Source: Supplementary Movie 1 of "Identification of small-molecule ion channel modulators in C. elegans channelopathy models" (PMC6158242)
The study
The authors make transgenic C. elegans carrying a chimera of the human hERG potassium channel and its worm homolog UNC-103, with or without disease-related mutations, under the unc-103 promoter (head neurons and vulva muscles). They use locomotion and egg-laying as readouts to screen small molecules that change channel function.

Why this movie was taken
It is the first of three behaviour movies, one per strain. This one shows wild-type N2 worms, with no transgene and no drug mentioned; the other two show the two transgenic strains. It is a single-panel greyscale transmitted-light view of several freely moving worms on a plate surface, with no fluorescent marker. Worms are kept on nematode growth medium at 20 °C; the paper's behavioural tests use young adults, but the age of the worms here is not stated. There are 76 frames; no clock or scale bar is visible, and frame interval and playback speed are not stated.

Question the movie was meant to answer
How do wild-type worms move, and what does their plate look like, as a reference for the transgenic strains?

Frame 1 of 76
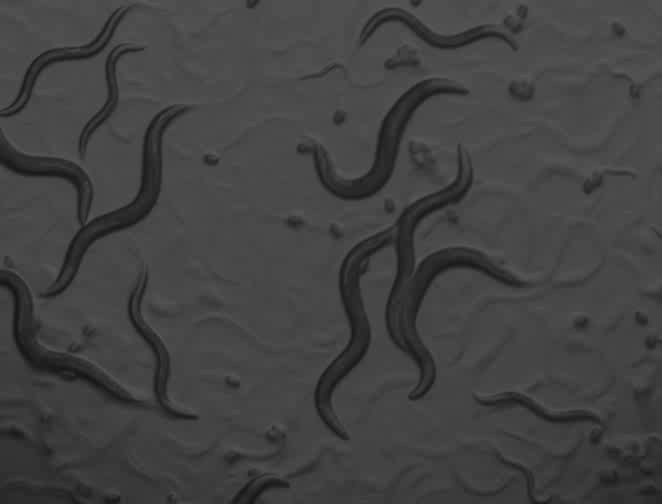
Wild-type *C. elegans* crawl by passing dorsoventral bends along the body. Cholinergic motor neurons contract the body-wall muscle on one side while GABAergic neurons relax the opposite side, and in other work stretch feedback carries each bend to the next segment. Ion channels set how readily these cells fire and recover. UNC-103, the worm's ERG-type potassium channel, damps excitability, including in the vulval muscles that expel eggs. These untreated N2 worms carry only their native channel, so their movement and egg output are the baseline for judging the hERG-chimera strains.

The worms hold smooth S- or C-shaped postures with about one to one and a half waves per body, as expected of coordinated crawling; none is kinked, tightly coiled or rod-straight. One frame cannot show speed or direction, but the sinuous grooves across the surface, probably in a bacterial lawn, show that worms have been undulating here. Thick, dark-bodied worms, probably adults, share the plate with slimmer, shorter ones that are probably larvae, and several touch or cross. The small dark ovals, single or clumped and roughly a twentieth of an adult's length, are probably laid eggs, which would mean working vulval muscles and a reproducing population.

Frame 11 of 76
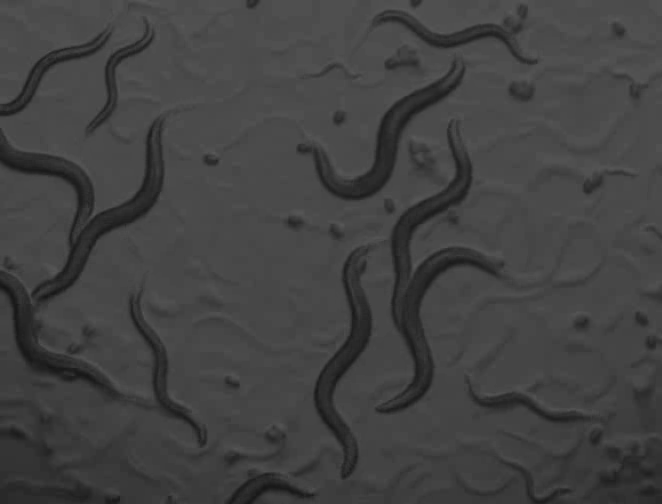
The worms are crawling forward: the leading head sets each new bend and the rest of the body slides through it. In the adult left of the touching pair, the blunt end advances by roughly a sixth of a body length and curls to the other side, while its tapered tail slips forward along the track. Its bends stay nearly fixed on the surface, so the contraction wave passes backward along the body about as fast as the worm advances, with little slip. The touching adults slide past each other in opposite directions, so contact does not stop them.

The U-shaped adult instead swings one end, probably the head, while its body stays put. Separate head motor circuits probably allow this steering without propulsion.

No new egg is evident. The oval beside the left adult stays in place as the tail slides past, so it was already lying on the plate.

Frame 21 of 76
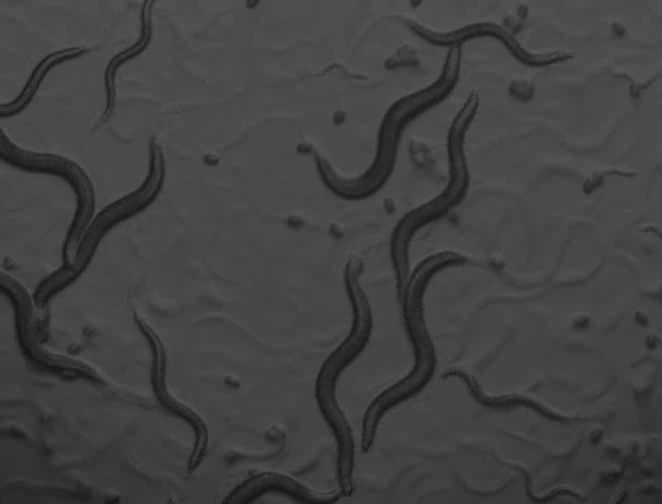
The worms keep crawling forward at a similar pace, and their heads alternate bends while the trunk follows. The right-hand adult of the touching pair swings its head from one side toward the other as its tail withdraws by roughly a seventh of a body length; its partner's head also swings over as it advances the opposite way. Head motor neurons probably start each alternation, and the ventral-cord motor neurons carry it backward. A slim worm, probably a larva, curls its head into a fresh bend, so smaller animals use the same pattern.

The U-shaped adult still only shifts its head, which now lies against a passing worm. Neither visibly reverses, although anterior touch can trigger backing in other work, so this contact is probably too gentle or is overridden. Two other adults have just met tip to tip; their response is not yet visible.

Egg laying is still not evident: the oval exposed behind the departing tail was already there, and eggs leave through the mid-body vulva.

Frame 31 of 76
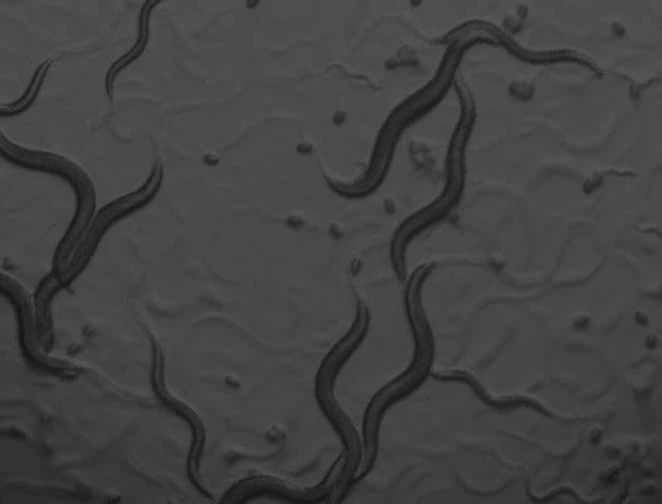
The crawling circuit keeps running forward through body contacts. The two adults that met tip to tip neither back up nor stop: they cross, and the one heading away draws its tail off an oval it had partly covered. Anterior touch neurons probably sense such contacts, but the input evidently does not switch the command circuit to reversal here.

The U-shaped adult now propels itself. Its tapered end slips along the bend by roughly a tenth of a body length while its front pushes against and overlaps the passing worm, which supports calling that end the head. Its trunk motor neurons and muscles are therefore working, and its earlier near-stillness was probably a pause.

The touching pair is almost separated. The upper adult curls its head to the opposite side until it meets the U-shaped worm's body, probably starting its next bend. In contrast, the slim worm reaches an adult's flank and then barely advances, perhaps blocked or pausing.

No egg can be seen leaving a vulva.

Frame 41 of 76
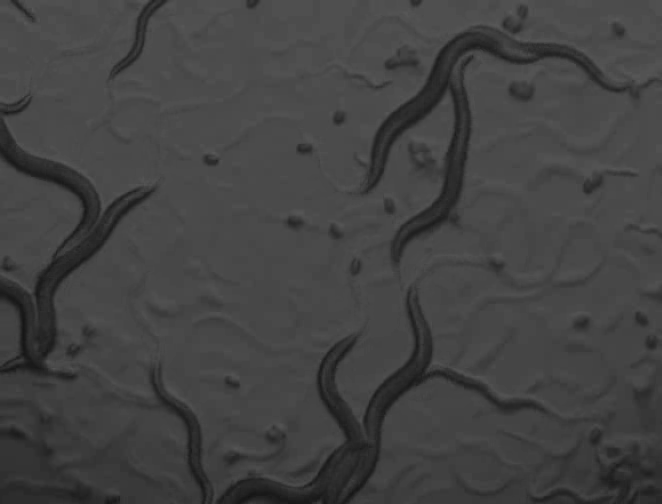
At the left, an adult switches from forward to backward crawling. Its head had been sliding along its neighbour; it pokes out past the neighbour's far side, flicks across to the near side beside a third worm, and then retreats by about a tenth of a body length. The body narrows at a fixed bend as thinner, more anterior segments slip back into it, so the whole animal is backing rather than only pulling in its head. Head touch is a likely trigger, since gentle head touch elicits backing in other work (PMC3614513), probably through command interneurons that hand the drive from forward to backward motor neurons; a spontaneous reversal is also possible. Its neighbour keeps going forward, its probable head emerging beyond the third worm, so contact does not stop every animal.

The U-shaped adult has resumed forward crawling: its tail slides out of the old rear bend by about a sixth of a body length, more than before, while its front runs along the passing worm. This supports a pause in locomotor drive rather than weak muscle. The touching pair has parted, its upper member advancing only slightly. The slim worm still barely moves against the adult's flank, so crowding may slow some animals.

The exposed ovals stay put and no laying is seen. In other work, eggs come in bouts separated by long quiet periods, so a short clip without laying need not indicate a vulval defect.

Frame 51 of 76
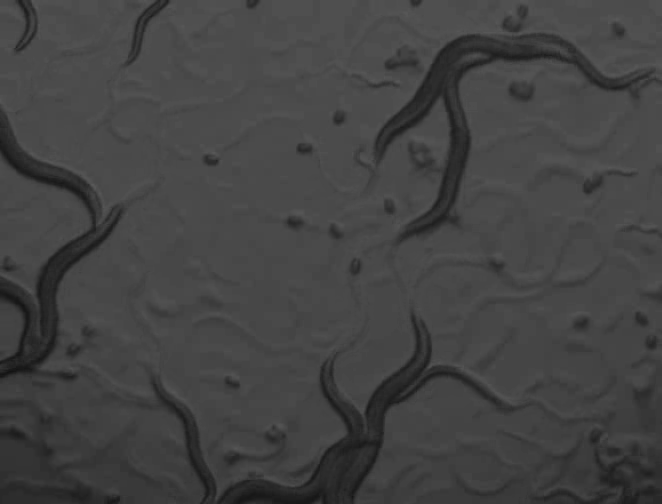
The left adult keeps backing while its neighbours go forward, so direction is set in each animal separately. Its head slides back along the neighbour's flank by about another sixth of a body length, and the bend it came through holds ever thinner, more anterior segments. The retreat is faster per frame than its earlier advance, as expected of an avoidance reversal. The neighbour meanwhile draws its tail along its groove, leaving an empty track, so the two part from both sides.

Elsewhere forward crawling persists, and several animals travel along each other's bodies. The upper adult of the former pair curves its head along the U-shaped worm's inner flank, and its tail slips forward by about a tenth of a body length. The U-shaped adult and the worm ahead of it keep advancing too. Head motor neurons probably steer around the obstacle using nose-touch feedback; capillary pull from the water film around each worm may also hold the bodies side by side.

The slim worm does the same: its front slides along the adult's flank while its tail leaves the old groove by about a fifth of a body length. This supports a temporary pause or block, since its locomotor drive clearly remains. Still no egg is laid.

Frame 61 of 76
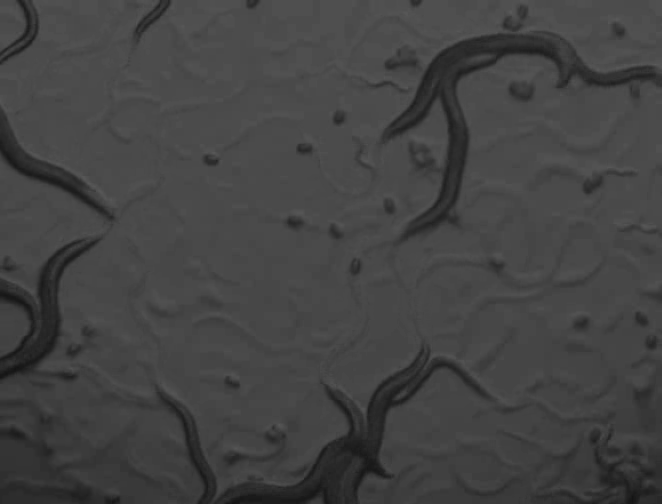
The left adult ends its reversal and reorients its head. The tip stays against the neighbour until it is nearly free, swings quickly to the outer side, stops retreating and edges forward again. The backing has covered roughly a third of a body length in all. In other work touch-evoked backing usually ends with a deep bend and turn, while short reversals mostly give shallow ones (PMC3614513); this swing resembles the shallow kind, although release from the neighbour may have helped it. The neighbour continues to draw its tail away.

Other adults thread through each other's bends and come out on the far side, so forward drive outlasts the crowding. In the upper group, a pointed tip, probably the U-shaped adult's head, pushes out across the worm ahead while its presumed tail slips forward by less than a tenth of a body length. In the lower group a similar tip emerges while another crossing adult's tail withdraws along its groove. The adult running along the inner flank nearly stops again, so its advance is intermittent.

Two thread-like wavy animals, probably newly hatched larvae, also move near the upper group. One shifts by about a fifth of its own length; the other, lying where the U-shaped adult's tail has withdrawn, extends its tip. They support a reproducing population, though no egg laying is visible.

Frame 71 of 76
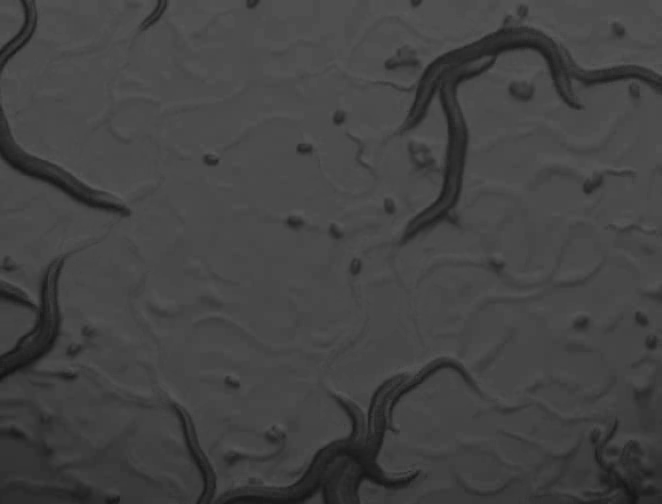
The locomotor circuit is producing repeated head bends and forward thrust, and the left adult that had reversed is crawling forward again. Its blunt head flicks to one side, swings back across to the other and edges outward, so its forward motor programme and exploratory head movements are both running. Its lower neighbour draws its tapered tail down the groove by roughly a sixth of a body length, leaving an empty track.

The U-shaped adult pushes its head well clear of the worm ahead while its tail moves up by about a tenth of a body length, so the whole body is being driven through. In the lower group, the crossing adult's emerging head curls into a new bend, and the slim worm slides farther along a neighbour's flank as that neighbour's tail withdraws.

The inner-flank adult barely moves, so stalling is individual rather than plate-wide. The thread-like larvae shift only slightly, and no egg is seen being laid.

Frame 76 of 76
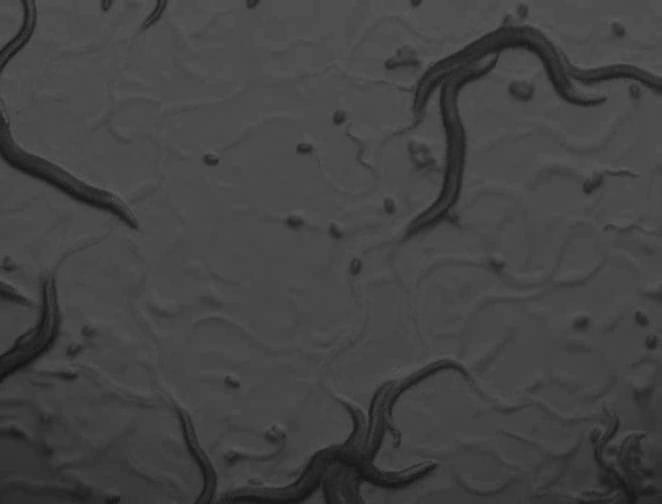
The wild-type worms end the clip still alternating head bends and driving forward. The U-shaped adult swings its freed head steadily from one side to the other and extends it past the worm ahead, while its tail slips forward by less than a tenth of a body length. Head motor neurons are probably switching the contracting side as trunk muscles keep pushing. The upper left adult's head also swings over and edges outward, so it has kept to forward crawling since its reversal, as its lower neighbour's tail withdraws along the groove.

In the lower group, the crossing adult's head moves farther out, and the slim worm's tip lengthens and hooks along the flank as thin tails draw in. Slender animals, probably larvae, flex within the clump at lower right. The inner-flank adult barely moves.

The baseline is therefore coordinated undulation, mostly forward, with individual pauses and one clear reversal that ended in renewed forward crawling, on a plate carrying probable eggs and larvae. No laying was seen, so egg-laying rate cannot be judged here.

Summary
*C. elegans* crawls by alternating dorsal and ventral body-wall muscle contraction. Known circuits start bends at the head, and ventral-cord motor neurons pass them backward. Here (frame numbers only; no time scale), adults and slimmer animals, probably larvae, moved mostly forward in shallow sinusoids. Their tails slipped along the grooves their bodies had made, so thrust involved little sideways slip (frames 1–21). The U-shaped adult moved little but its head until about frame 21, then crawled out of its bend (frames 31–41) and pushed its head past the worm ahead (frames 61–76), showing a pause rather than weak muscle. Worms met, crossed and slid along one another. Most kept driving forward, while one adult nearly stalled along a neighbour's inner flank (frames 51–76). One left-hand adult clearly reversed: it slid forward along its neighbour until about frame 33, flicked its head across beside a third worm, backed by about a third of a body length by frame 53, swung its head outward and resumed forward crawling. Probable eggs stayed in place, and no laying was seen.

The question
The movie answers this partly. Wild-type worms move by smooth, coordinated undulation with about one to one and a half waves per body, alternating head bends, occasional individual pauses and at least one reversal; frames 1–41 show free crawling best. Their plate carries adults, smaller animals that are probably larvae, scattered and clumped ovals that are probably eggs, and sinuous tracks (all frames, clearest in 1 and 41). This is a useful qualitative reference. Against it, the A536W worms in the second movie hardly leave their places and move mainly their heads, with no eggs or larvae evident in view, whereas the A536W/A561V worms in the third crawl among probable eggs and larvae. Unknown frame intervals prevent comparing speeds. Speed and bend frequency cannot be given in real units, crowding affects later frames, and egg-laying rate is unknown because every oval we could follow was already present.

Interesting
1. Several adults stay side by side in contact (frames 41–76), although others part and N2 is a solitary strain compared with wild isolates (PMC6224195). Chance encounters, capillary pull or patchy food could explain this. I am sure of the contact but not of any attraction. Tracking at different densities, with *npr-1* mutants as a social control, would test it.

2. Most head contacts cause no reversal (frames 21–51), yet one adult backs away after its head pokes between two others (frames 33–53), faster per frame than it had advanced. Nose touch triggers backing in other work (PMC2729924). Glancing contact or feeding state may decide between the two outcomes, or the reversal may have been spontaneous. I am confident of the reversal but not of its trigger. Scoring many collisions on and off food, and imaging calcium in ASH and AVA, would test it.

3. The U-shaped adult swings its head while its trunk stays nearly still, then resumes crawling (frames 1–41). This suggests that head steering can run without trunk propulsion. I am fairly sure of the pause but not of its cause. Calcium imaging of head and ventral-cord motor neurons, or optogenetic silencing of forward command neurons, would test it.

